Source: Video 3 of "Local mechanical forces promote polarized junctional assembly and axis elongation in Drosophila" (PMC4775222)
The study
The authors film the germband, the epithelial sheet of the Drosophila embryo that lengthens from head to tail as cells swap neighbours. Where four or more cells meet at one point (a multicellular vertex), they use drugs, lasers and image analysis to ask what controls the formation of new cell contacts there.

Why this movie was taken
It tests a drug, Cytochalasin D, which blocks actin polymerization. Embryos (mounted at stage 7) were injected with 50% DMSO as control (left panel) or 5 mM Cytochalasin D (centre and right panels); the drug is predicted to be diluted about 50-fold inside. E-cadherin:GFP (grey) marks cell outlines. Spinning disk confocal, one stack every 10 s; printed clock (min:s) runs 00:00 to 02:40. Anterior left, dorsal up. White arrows appear in the first frame; this caption does not explain them, but they probably mark the vertices of interest. No scale is given.

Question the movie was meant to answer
Does Cytochalasin D change whether, how fast or in which direction new contacts form at multicellular vertices?

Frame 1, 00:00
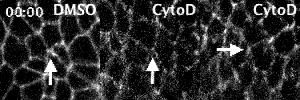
The germband is a single-layered epithelium whose cells adhere through E-cadherin clusters coupled by catenins to cortical actin and myosin II. In earlier work on this tissue, myosin enriched at contacts between anterior and posterior neighbours shrinks those contacts until four or more cells meet at one vertex. A new contact then grows along the head-tail axis, separating the former neighbours and lengthening the tissue (PMC6037471). Growth of that contact could depend on pulling by the medial actomyosin of surrounding cells, on local actin assembly, or on tissue-scale tension. Cytochalasin D caps actin barbed ends, so it probes the mechanisms that need a renewing actin network, though it will probably weaken both contractility and junction support.

At this starting point, the control cells have nearly continuous E-cadherin belts and pack as taut-looking polygons. At the arrowed site a rounded anterior cell and the anterior corner of a small posterior cell come almost together, with a dorsal and a ventral neighbour above and below. In both drug-treated embryos the E-cadherin outlines are fainter, patchier and broken in places, although cells remain packed together. Four cells crowd the central arrowed vertex, whereas the right-hand arrow marks a steep E-cadherin streak where an anterior and a posterior cell still touch. Actin loss may already have disturbed junction organization, but noisier imaging or a different focal depth could contribute. One frame cannot yet show whether any vertex is resolving.

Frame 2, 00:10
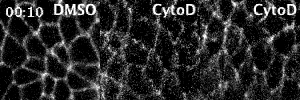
Neighbour exchange has not visibly advanced in any of the three embryos over these 10 s. Contacts remodel over minutes, so a single interval mostly captures small shifts and fluctuating E-cadherin signal. In the control, the same cells still surround the marked site, where E-cadherin stays concentrated. The signal there looks slightly more spread between neighbouring corners, but I cannot yet tell a nascent contact from flicker. With the arrow gone, a continuous contact can be seen running from near this site to the next bright vertex.

In the drug-treated embryos, several outlines are easier to follow than before, especially around the cells next to the marked vertex in the right-hand embryo. Some of the earlier breaks were therefore probably noise or focus, not lost junctions. E-cadherin still looks weaker and patchier than in the control, but adhesion holds the sheet together, perhaps through surviving stable actin and existing cadherin clusters.

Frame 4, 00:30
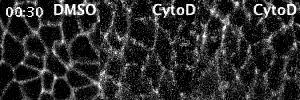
In the control, the arrowed vertex is resolving: the anterior cell and the small posterior cell move apart, and their dorsal and ventral neighbours meet along a short new contact between them. The contact lies almost exactly along the head-tail axis and has about doubled since 00:00, to roughly a third of the small cell's diameter. Both ends move outward, so cells on each side may be pulling, though contractility is unlabelled. E-cadherin that was concentrated at the small cell's anterior corner is spread thinner here, as expected if one crowded vertex splits into two; the new contact itself is faint. The small cell also becomes longer and narrower, tapering toward its posterior-ventral tip, which fits tension along its junctions.

In the central drug-treated embryo, four cells still crowd the marked vertex. In the right-hand one, the steep contact between the anterior and posterior cells persists at about the same length, and no head-tail contact forms. Individual borders strengthen and fade between time points, so the patchiness is partly noise. Thirty seconds is too short to call this a block.

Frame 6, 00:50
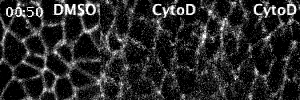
In the control, the new head-tail contact keeps growing as the anterior and small posterior cells draw apart. It now reaches about half the small cell's diameter, about three times its length at the start. The small cell's anterior side sharpens into a corner with a strong E-cadherin focus, which is the posterior end of this contact; a corner drawn to a point there suggests pull on the vertex. The anterior cell's apex has become smaller, by about 15% since 00:00, and its posterior corner lies farther forward. Its contraction could help open the contact, though the lengthening contact also cuts into that cell's outline, and myosin is not labelled.

In the central drug-treated embryo, the ventral cell's dorsal tip begins to draw back from the crowded vertex, and a faint steep border may now separate the anterior and posterior cells. That would be a contact at right angles to the control's, but it must persist to count. In the right-hand embryo, the steep contact remains and no head-tail contact appears. Outlines elsewhere sharpen or fade, but cells still hold together.

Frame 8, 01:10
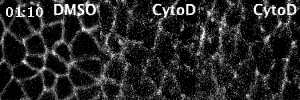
In the control, the new contact gives back some of its length but does not close. The small cell relaxes from its tapered shape into a rounder one, and its anterior corner moves back toward the head, so the contact shortens from about a half to just over a third of the small cell's diameter, still about twice its starting length. Its dorsal-anterior border bows out into the dorsal neighbour, and the anterior cell's apex re-expands slightly. Loss of pull from either side, or the small cell's own pressure, could do this; in other studies of this tissue, medial actomyosin drives oscillations of apical area (PMC6037471), but myosin is unlabelled here. The small cell's posterior-ventral vertex gains a streak of E-cadherin without clear separation of cells.

In the central drug-treated embryo, the gap between the dorsal cell and the ventral cell's tip stays open at both time points, with the anterior and posterior cells probably in contact across it. This new border is faint and steep, across the head-tail axis. In the right-hand embryo, the ventral cell's tip lies a little farther dorsal, and no head-tail contact is discernible.

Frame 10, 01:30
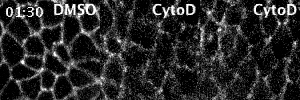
In the control, the small cell is being drawn back into an angular, tapered shape, so its rounding was brief, while the new head-tail contact beside it persists. That contact recovers slightly, to about two fifths of the small cell's diameter, and keeps the anterior and small cells apart. E-cadherin concentrates in foci at the small cell's dorsal vertex, then at its anterior-dorsal shoulder, and a strong focus marks the contact's posterior end. Reversals of cell shape within tens of seconds fit pulsed actomyosin contraction, though myosin is unlabelled and some focus change could contribute.

Behind the small cell, the tall dorsal cell's ventral tip appears to wedge further between it and the large posterior cell, but this must persist to count as neighbour exchange. At the small cell's posterior-ventral vertex the cells still meet in a compact E-cadherin patch.

In the central drug-treated embryo, the ventral cell's tip lies still farther from the dorsal cell, and the steep border between anterior and posterior cells is probably longer than a minute ago. In the right-hand embryo, the corresponding steep contact is still present. E-cadherin segments elsewhere fade and reappear without consistent direction.

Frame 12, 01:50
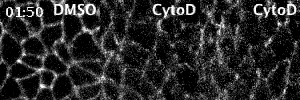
In the control, the new head-tail contact holds and perhaps inches longer while cells around it remodel. Its length is now a little under half the small cell's diameter, only slightly more than at 01:30. A flat cell, anterior and ventral to the small one, stretches toward the head: its anterior vertex advances in the same direction at both time points while its posterior-dorsal corner barely moves. The cell sharpens to a point there, so anterior neighbours are probably pulling that vertex, though its own shape change could also push it. At its opposite end, the cell below arches its dorsal border upward, and E-cadherin at their shared vertex shifts from an oblique to a more head-tail streak, whose ends have not clearly separated. The steep contact between the flat cell and the small cell's ventral neighbour is shorter, by about a tenth since 01:30, as expected of a contact that myosin shrinks; myosin is unlabelled.

In the central drug-treated embryo, the steep border becomes harder to follow as signal fluctuates, though no head-tail contact replaces it. In the right-hand embryo, one cell's outline becomes nearly continuous, probably clearer signal from an existing junction; its ventral cell's tip has crept dorsally, so the steep contact there looks shorter than at first.

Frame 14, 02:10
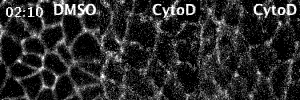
In the control, the new head-tail contact lengthens again, to about half the small cell's diameter, as the anterior cell's apex shrinks. The two former near-neighbours are now clearly separated by the dorsal and ventral cells, so the exchange at this vertex is holding. A second site behaves differently. The cell below the flat cell loses its arched dorsal border, which straightens into an oblique line, and the E-cadherin streak between them tilts back from head-tail, so no lasting contact has formed there. The flat cell's anterior vertex advances once more and then settles back. Brief pulls that relax would explain this, probably from pulsed actomyosin. E-cadherin strengthens along the steep contact between the flat cell and the small cell's ventral neighbour, which is at most slightly shorter than at 01:50.

In the central drug-treated embryo, an oblique-to-steep border becomes traceable from below the dorsal cell to the ventral cell's flank, and its upper part probably belongs to the anterior-posterior contact. In the right-hand embryo, the outline that was nearly continuous fades dorsally; the steep contact persists and no head-tail contact appears.

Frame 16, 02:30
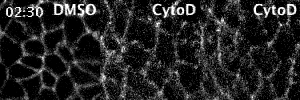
In the control, the new head-tail contact reaches its greatest length so far, over half the small cell's diameter, after a brief dip at 02:20. The anterior cell's posterior corner has moved farther toward the head, and the small cell's anterior corner lies farther toward the tail, so the contact opens from both ends. The small cell also deforms: the border it shares with its dorsal neighbour first pulls nearly straight, then bulges into that neighbour as the cell rounds its dorsal-anterior shoulder. Changes that reverse within about 10 s fit junctional tension, probably pulsed, competing with pressure or pull from either cell. E-cadherin briefly brightens at the posterior-ventral vertex, then dims, but the whole control sheet is dimmer at 02:30, so focus may account for that. The steep contact beside the flat cell does not shorten further.

In both drug-treated embryos, E-cadherin stays patchy but cells remain joined. The central embryo's ventral cell still lies away from its dorsal neighbour, with a steep border between the anterior and posterior cells. The right-hand embryo forms no head-tail contact.

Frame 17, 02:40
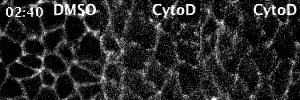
The control vertex has resolved along the head-tail axis. Its new contact is now the longest yet, nearly four times its length at the start and about 60% of the small cell's diameter. It grew in bouts, fast in the first 50 s, then pausing, then growing again after 02:00. The anterior cell's apex is about 18% smaller than at 00:00, while the small cell's has no clear net change. E-cadherin strengthens where the flat cell meets the cells ventral to it, but that second vertex stays compact.

In the central drug-treated embryo, the opposite orientation prevails: the ventral cell's tip has withdrawn, and a steep border probably joins the anterior and posterior cells, so they stay neighbours. In the right-hand embryo, the steep contact seen from the start is somewhat shorter, as its ventral cell has crept dorsally, but no head-tail contact has formed. Treated junctions looked weaker throughout, consistent with actin loss but without a pre-drug baseline. The cells can still remodel, so what they lack here is mainly the normal direction of contact growth. Faint outlines and one or two vertices per condition keep this provisional.

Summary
The germband lengthens as cells swap neighbours: contacts between anterior and posterior neighbours shrink into crowded vertices, from which new head-tail contacts grow. In the control, the anterior cell and the small posterior cell almost touch at the arrowed vertex at 00:00. A contact between their dorsal and ventral neighbours then opens along the head-tail axis, from about a sixth of the small cell's diameter to about a half at 00:50. It slips back by about a quarter at 01:00 to 01:10 as the small cell rounds, recovers, and reaches about 60% at 02:40. Both ends move apart. Nearby, the steep contact between the flat cell and the small cell's ventral neighbour shortens by about a quarter, the earlier step of an exchange.

In both drug-treated embryos E-cadherin is faint and patchy from 00:00, yet the cells stay joined. In the central one, four cells meet until about 00:30; the ventral cell's tip then withdraws, and a steep border probably forms between the anterior and posterior cells, across the body axis. In the right-hand one, a steep contact between anterior and posterior cells is already present, becomes somewhat shorter, and gives way to no head-tail contact by 02:40.

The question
Partly, and most clearly for direction. The control vertex grows a head-tail contact (compare 00:10, 00:50 and 02:40); neither drug-treated vertex does. The central treated vertex does not simply stall: from about 00:40 it seems to resolve at right angles to normal, keeping anterior and posterior cells together (compare 00:10, 01:30 and 02:40). This supports a need for actin polymerization in directing contact growth, more than in allowing any contact to form. Speed cannot be compared, because the treated lengths are too noisy in single frames. The clip is short, with one control and two treated vertices, and faint E-cadherin makes the treated borders uncertain. The drug could act through contractility, junction support or both.

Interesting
1. The control contact grows in bouts and is longest when the anterior cell's apex is smallest; that cell ends about 18% smaller, while the small posterior cell ends near its starting size. Contraction of the anterior cell could pull the contact open, although the growing contact also reshapes that cell. Sure of the association, unsure of the cause. Image myosin with E-cadherin, and laser-ablate the anterior cell's medial network during growth.

2. A second crowded control vertex, where the flat cell meets its posterior and ventral neighbours, stays compact and E-cadherin-rich through 02:40 while the arrowed one resolves nearby. Resolution may depend on local forces rather than tissue-wide tension alone. Fairly sure of the difference, but it may simply be at an earlier stage, since the steep contact above it is still shrinking. Track many vertices from their formation and measure local tension.

3. The two treated vertices behave differently: the central steep border opens while the right-hand one shortens. Junctions can therefore still move under the drug, but perhaps without a consistent bias. Moderately sure of both. Measure the angle of every new contact at many treated vertices, with a brighter junction marker and images before injection.

